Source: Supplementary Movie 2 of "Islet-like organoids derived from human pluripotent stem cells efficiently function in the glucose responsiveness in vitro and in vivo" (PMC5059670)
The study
The authors differentiate human embryonic stem cells stepwise into pancreatic endocrine cells, dissociate them, culture them on non-coated plates to obtain three-dimensional clusters, and test the clusters in culture and after transplantation into diabetic mice.

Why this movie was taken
It is part of the tests of the clusters in culture. Clusters attached to Matrigel-coated cover-slips were loaded with Fluo-4 AM, a dye that is brighter when cytosolic calcium is higher (shown in grey). There is a single panel. Images were taken at 60x every 10 s for 20 min: 2 min in 2.5 mM glucose, 15 min in 27.5 mM glucose, then 3 min back in 2.5 mM glucose. No clock is printed in the first and last frames, and the file repeats frames, so solution changes cannot be placed exactly. A yellow box marks a spot chosen by the authors. Scale bar 50 µm. The stem cell line is probably H1 (WA01), but the caption does not name it.

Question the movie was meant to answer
Does cytosolic calcium in cells of the clusters change when the glucose concentration is changed, and if so, in which cells and when?

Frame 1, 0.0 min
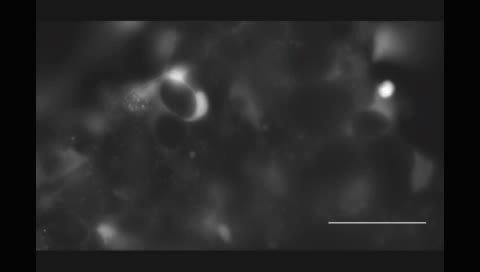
These stem-cell-derived endocrine clusters are meant to work like islets, in which a beta cell couples glucose metabolism to insulin release. In mature beta cells, glucose enters through transporters, is phosphorylated by glucokinase and raises the ATP/ADP ratio. This closes K-ATP channels and depolarizes the membrane, and voltage-gated channels then admit the calcium that triggers granule exocytosis. Stem-cell-derived cells often have only part of this coupling, and clusters can also contain alpha-like, polyhormonal or non-endocrine cells. The step from 2.5 to 27.5 mM glucose tests whether the chain works up to calcium entry, and the return to 2.5 mM tests whether it reverses; insulin release itself is not seen.

The cluster should now be at its low-glucose baseline. Most cells have weak Fluo-4 signal, consistent with low resting calcium, while a few are brighter, notably the cytoplasm capping a dark oval about 20 µm long, and a crescent along its flank; the oval is perhaps a vacuole or a poorly loaded cell. Because Fluo-4 is not ratiometric, this brightness could reflect dye loading or thickness as well as calcium. The fine puncta beside the oval probably hold dye trapped in organelles, and the compact, intensely bright sphere is probably a dying cell or fragment. Only changes from each cell's own baseline will be informative.

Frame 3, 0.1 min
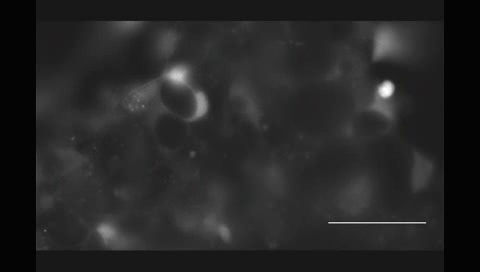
Several cells on one side of the cluster lose Fluo-4 signal together while still in low glucose, so their cytosolic calcium probably started from a raised level and is now falling. The granular cell beside the dark oval loses about a quarter of its signal within one 10 s sampling step, a blurred rounded neighbour nearly fades out, and the triangular cell near the adjacent edge weakens. The crescent on the oval's flank has also started to fall, by about a fifth, and the cap dims less. Most of the field holds steady, which argues against general bleaching. In the opposite direction, a cell fanning out from a bright body at the cluster's near edge probably brightens briefly. The puncta in the granular cell stand out more clearly as the cytosolic haze drops, which fits dye held in organelles, although a small focus shift could also sharpen them.

This early, a glucose effect is unlikely. Falling at the same moment in several cells fits shared recovery from handling, dye washing or the onset of illumination; spontaneous transients, which alpha cells and immature endocrine cells can show in low glucose, could also be ending. The baseline is therefore not quiet in every cell, and a later rise must exceed such drift.

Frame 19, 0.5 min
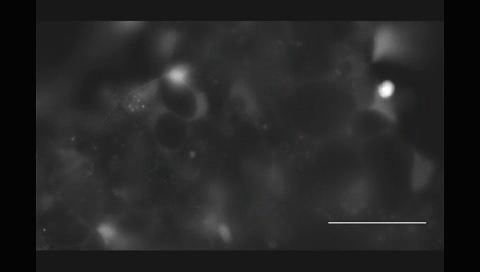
The cell forming the crescent along one flank of the dark oval completes a large fall in cytosolic calcium while still in low glucose. Its Fluo-4 signal was already dropping, loses most of the remainder in a single 10 s step between about 10 and 20 s, including along the thin rim that continues around the oval, and then settles at less than half its starting level. A fall over tens of seconds to a plateau fits the end of a calcium transient: entry or store release stops, and pumps in the plasma membrane and ER probably clear the remainder. Dye loss could also dim the cell, and only a later rise would exclude it. A focus shift is less likely, because the crescent keeps its shape and most of the field barely changes.

The bright cap at the oval's end dims only slowly over the same time, so cap and crescent are probably separate cells. The granular cell drifts a little lower, close to the level it had just reached. Several cells thus began the recording raised and settled within the same half minute, which looks like shared recovery from a disturbance; the different depth and speed of each fall still shows that each cell handles its calcium separately.

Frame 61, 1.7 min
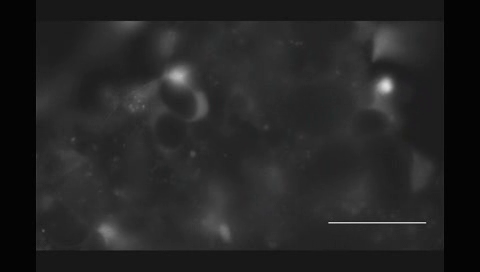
The granular cell fires a clear spontaneous calcium transient while still in low glucose. Its cytoplasm, including the arm toward the cap, climbs from about 0.7 min, peaks near 1.2 min roughly a quarter above its level before, and is back by about 1.7 min, a course of about a minute that fits a burst of entry or store release followed by pumping. Other cells act separately: the fan-shaped cell at the near edge brightens for a single sample at 1.0 min, the triangular edge cell at 1.5 min, and the crescent climbs to about a fifth above its low point. A cell in the middle of the cluster instead gradually loses much of its Fluo-4 signal, leaving a faint outline, and a blurred cell nearer the far edge also weakens; their calcium may be settling, or dye may be bleaching. The cap changes little, so it and the crescent still do not act together.

The intense sphere shifts and blurs in one step around 1 min, suggesting a slight movement or focus change, but the granular cell was already rising before it. Some cells are therefore excitable without added glucose. In other stem-cell-derived islets, a subset of cells likewise oscillates in low glucose [PMC9287162].

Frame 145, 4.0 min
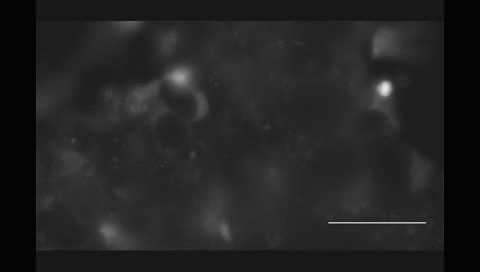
Individual cells begin firing brief calcium transients soon after glucose should have stepped to 27.5 mM, while most of the cluster shows no rise. The crescent climbs by about a fifth near 2.7 min and settles over the next half minute or more. The strip of cytoplasm between the granular cell and its blurred neighbour then brightens at 3.2 min, and the rounded neighbour itself flares at 3.5 min, to well over half again its resting signal, and is nearly back one sample later. A cell deeper toward the near edge brightens at 3.3–3.5 min as well. A rise and clearance within about 20 s fits a short burst of voltage-gated entry or store release followed by fast pumping. The strip and the rounded neighbour firing in turn could mean that a signal passes between them, or chance.

The granular cell does not take part; its cytoplasm stays near its resting level. A delay of one to several minutes is usual in mature beta cells while metabolism closes enough K-ATP channels, so these events come at a plausible time. Yet they are single brief flashes, and similar activity was present in low glucose, so a glucose effect is unproven. The slow dimming of the cap better fits bleaching or focus drift than ER calcium uptake.

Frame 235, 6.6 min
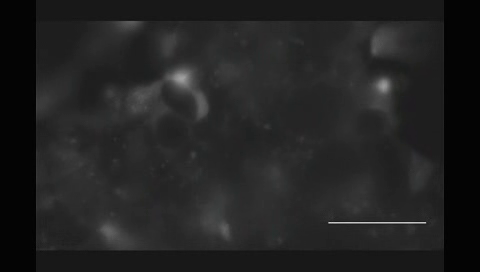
Several cells now fire distinct calcium transients, with high glucose probably present for minutes. The granular cell gives its strongest transient so far: a small step at 5.0 min, then a flare through body and arm at 5.5 min to about half again its resting signal, cleared within about 20–30 s. At 6.0 min its rounded neighbour flares for the second time, and the triangular edge cell, about 25 µm away from that neighbour, brightens in the same sample. The fan-shaped cell at the near edge flashes at 4.5 and 5.3 min. Repeated firing of the same cells at fixed places shows recurrent excitability.

One cell deep in the cluster, on the far side of the cap, behaves differently. Its blurred cytoplasm starts rising near 4 min, peaks briefly at 4.5 and 5.3 min, and then stays about a fifth to a quarter above its starting level through 6.6 min. A delayed rise to a maintained level is what closing K-ATP channels and steady calcium entry would give, making it the best candidate for a glucose response. The intense sphere shifts and dims from 5.3 to 6.0 min, so a focus change may contribute, but it would not readily produce the separate earlier peak. The cap does not join, and no cluster-wide rise occurs.

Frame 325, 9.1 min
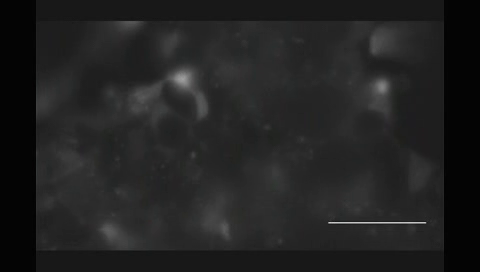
Individual cells continue to fire separate calcium transients, probably in high glucose, while most of the cluster stays quiet. The granular cell brightens throughout its cytoplasm, including the arm reaching toward the cap, peaks near 7.5 min at about a quarter above rest and is back by about 8.0 min. A second cell, deeper toward the near edge, flares at 7.8 min to nearly half again its resting signal, with its whole rise and fall taking about 50 s. The fan-shaped near-edge cell flashes at 7.7 and 8.7 min. The crescent also brightens modestly from about 6.5 to 7.5 min, although focus was shifting then. Such time courses would fit a short burst of voltage-gated entry or store release followed by pumping.

The deep cell beyond the cap stays above its starting level but declines slowly, so its elevation outlasts any of the transients. The intense sphere sharpens from about 7.0 min, so focus may add to the granular cell's rise, but it cannot easily explain the isolated flare. The cap does not join in and the peaks are not simultaneous, so strong electrical coupling is not evident. Glucose may be driving a responsive minority, but the granular and near-edge cells also fired in low glucose, so spontaneous activity remains possible.

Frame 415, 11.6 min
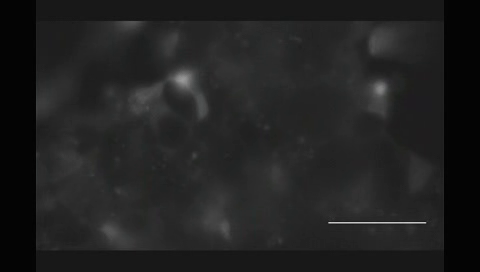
The triangular cell at the cluster's edge fires its largest transient since the recording settled, probably with glucose still high. Its cytoplasm brightens at 10.5 min, peaks at 10.7 min more than a third above rest and is back by about 11 min. It had also brightened with its rounded neighbour at 6.0 min, but the neighbour stays dark now, so the two can act independently. The fan-shaped near-edge cell flashes at 10.5 min, the cell that flared at 7.8 min brightens slightly for one sample at 9.8 min, and the crescent is modestly brighter around 9.3 min. The granular cell stays near rest apart from slight fluctuation, and the cap dims slowly. The intense sphere's shift and brightening are better explained by movement or focus than by calcium.

In mature islets, sustained high glucose typically keeps K-ATP channels largely closed and drives repeated, coordinated oscillations or a raised plateau. Here the activity is repeated but not coordinated, and only the deep cell beyond the cap retains a dwindling elevation. Separate irregular firing fits weakly coupled, immature or mixed endocrine cells. The silent cells may couple metabolism poorly to depolarization, lack enough calcium channels, or not be beta-like; without a depolarizing stimulus such as KCl, the movie cannot separate these.

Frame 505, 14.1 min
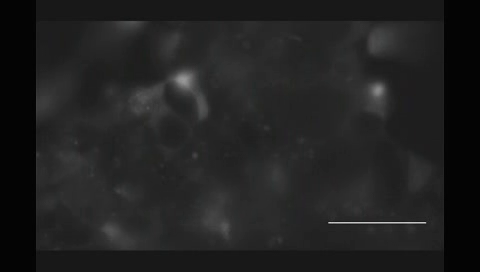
A few cells keep firing small, separate calcium transients late in what is probably high glucose, while the granular cell and cap stay near rest. The triangular edge cell brightens by about an eighth at 12.7–13.0 min. The cell that flared at 7.8 min rises again from about 13.8 to 14.0 min by roughly a fifth, and the fan-shaped near-edge cell flashes at 13.0 and 14.0 min. These are weaker than the earlier flares, perhaps because less calcium enters, but dye bleaching and focus drift would also shrink them. The deep cell beyond the cap stays slightly above its starting level while its surroundings fade.

In mature beta cells, 27.5 mM glucose nearly saturates glucokinase. If the solution reached these cells, sugar supply is therefore unlikely to limit the non-responders, and any block would probably lie in glucose uptake or phosphorylation capacity, mitochondrial ATP production, K-ATP closure or calcium entry. The near-edge cell's continued flashes, at intervals broadly like those in low glucose, suggest a spontaneous rhythm rather than one set by glucose.

The intense sphere blurs from about 12.0 to 12.9 min, then sharpens again; the brighter wedge of cytoplasm beneath it fits spreading light from a moving or defocused object better than a calcium transient.

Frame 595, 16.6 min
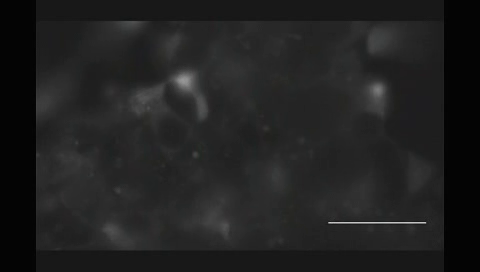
The rounded cell beside the granular cell, on the side away from the dark oval, fires another brief calcium transient late in high glucose. Its body is indistinguishable from background at 14.8 min, peaks at 15.0 min about half again above its resting level, remains bright one sample later and is gone by 15.3 min. The same cell flared at 3.5 and 6.0 min, so this is a recurrently excitable cell and a drifting fragment is unlikely, although it lies out of focus. Its clearance within about 20 s fits a short burst of voltage-gated entry or store release followed by rapid pumping. The cell that flared at 7.8 min ends its rise of 14.0 min and brightens weakly again at about 15.5 min, and the fan-shaped near-edge cell flashes as the interval ends.

The adjoining granular cell, cap and crescent keep their levels, so the signal does not visibly spread, again suggesting little electrical coupling or calcium-wave propagation here. A gap of nine minutes between two flares of the same cell is too irregular to call a glucose-driven oscillation. Glucose may raise the chance of such firing, but spontaneous activity explains it as well, and it is not the sustained or synchronized response expected of mature, coupled beta cells.

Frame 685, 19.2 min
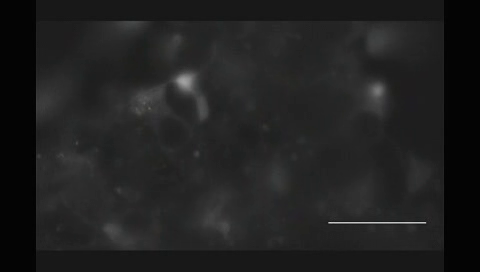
The cluster becomes calmer as the solution has probably returned to 2.5 mM glucose, with only small residual transients and no clear, shared fall in calcium. The fan-shaped near-edge cell flashes once more at 17.7 min, the triangular edge cell brightens slightly at 17.5 min and the cell that flared at 7.8 min barely brightens near 18.3 min. In a glucose-responsive beta cell, falling ATP/ADP would reopen K-ATP channels, repolarize the membrane and stop voltage-gated calcium entry. Here most cells had no sustained elevation for that to reverse, and the large flares had already stopped before the switch.

The deep cell beyond the cap, the one cell that had held a raised level, slips by about 5% between 17 and 19 min, more than the field as a whole. That is the right direction and time for reversal, but the cap and granular cell also dim while the puncta sharpen, so a local focus shift explains it at least as well.

Across the movie, a few cells fired repeated, mostly unsynchronized transients, largely during the high-glucose period, but several also changed calcium before the step. This field therefore suggests at most sparse, poorly coordinated glucose responsiveness; it cannot show whether the silent cells are beta-like or how much insulin the cluster releases.

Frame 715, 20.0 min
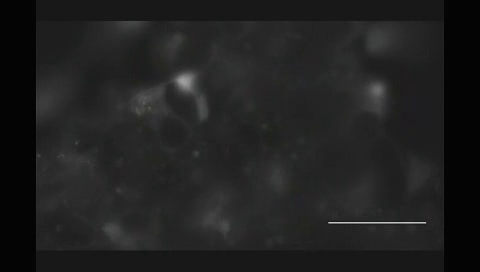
The cluster ends the recording quiet, probably in 2.5 mM glucose, with no new calcium transient and no shared fall. The granular cell holds its level, so the slight dimming I noted at 19.2 min has not deepened into a clear repolarization-like drop. The cap and crescent nearly keep their brightness. The intense sphere softens and dims a little, which a small focus drift explains better than calcium.

Steady Fluo-4 signal here probably means that influx and pumping are in balance in most cells, but it cannot show that resting calcium is normal. A fall in glucose can only lower calcium that glucose was holding up, and most cells showed no such elevation, so this flat ending neither confirms nor excludes working K-ATP channels.

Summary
In a mature beta cell, glucose metabolism raises ATP/ADP, closes K-ATP channels, depolarizes the membrane and opens voltage-gated calcium channels; low glucose reverses this. Fluo-4 follows only the calcium step. In the first half minute, in low glucose, the granular cell, its rounded neighbour, the triangular edge cell and the crescent dimmed together, as if settling from a disturbance. The granular cell then fired a transient at 1.2 min, before the glucose step. Brief transients recurred through the probable high-glucose period: the granular cell at 5.5 and 7.5 min, the rounded neighbour at 3.5, 6.0 and 15.0 min, the edge cell at 6.0, 10.7 and 12.8 min, a deep near-edge cell at 3.5, 7.8 and 14.0 min, and a fan-shaped near-edge cell about every one to two minutes, with longer gaps. One deep cell beyond the cap rose from 4 to 5.3 min and stayed above its start for many minutes while slowly declining. Only small transients followed the probable return to low glucose. Mean signal over the field fell by nearly a fifth in 20 min, probably through bleaching, dye loss or focus drift.

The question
Yes, calcium changes in individual cells, but the movie does not show that glucose causes it. At least five cells fire repeatedly, and their largest later flares fall between 3.5 and 15 min. The distinct images match one every 10 s for 20 min, so the nominal switches fall at 2 and 17 min, although solution arrival is not seen. The granular and near-edge cells fired before 2 min, and the near-edge cell kept flashing without a clear change in rate. Two minutes is too short to show that cells firing every few minutes were silent in low glucose. The deep cell's delayed, maintained rise best fits a glucose response, with a slight fall after 17 min, but focus drift may contribute. Most cells show no clear rise, and there is no shared plateau or fall. In other stem-cell-derived islets, some cells oscillate in low glucose with little further change in high glucose, while others respond with raised, often oscillating calcium [PMC9287162]; this field could contain both. The authors' box is not visible in these frames, so I could not tie it to a cell.

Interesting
The dark oval, about 20 µm long, between cap and crescent, with another rounded dark body beside it, could be a vacuole, a small lumen or a poorly loaded cell. If a cell, it would be invisible to this assay, so non-responders could be undercounted. I am sure of the dark profiles, not their identity. Confocal stacks with membrane, nuclear and viability dyes would tell.

The granular cell's puncta persisted while its cytoplasmic signal changed, suggesting dye held in lysosomes, other organelles or granules (moderate confidence). Co-loading with LysoTracker, or using a genetically encoded cytosolic calcium sensor, would test this.

Most transients did not visibly spread to neighbours, including the cap. A few coincided: the rounded neighbour and edge cell, about 25 µm apart, at 6.0 min, and the fan-shaped cell and the deep cell beyond the cap, about 80 µm apart, at 4.5 and 5.3 min. These may be chance, since timing across the active cells was no more alike overall than expected for independent cells, and at other times each fired alone (low confidence). Connexin-36 staining, dye transfer, insulin and glucagon staining of the same imaged cells, a longer low-glucose baseline and a final KCl pulse would separate weak coupling, spontaneous firing and absent excitability.

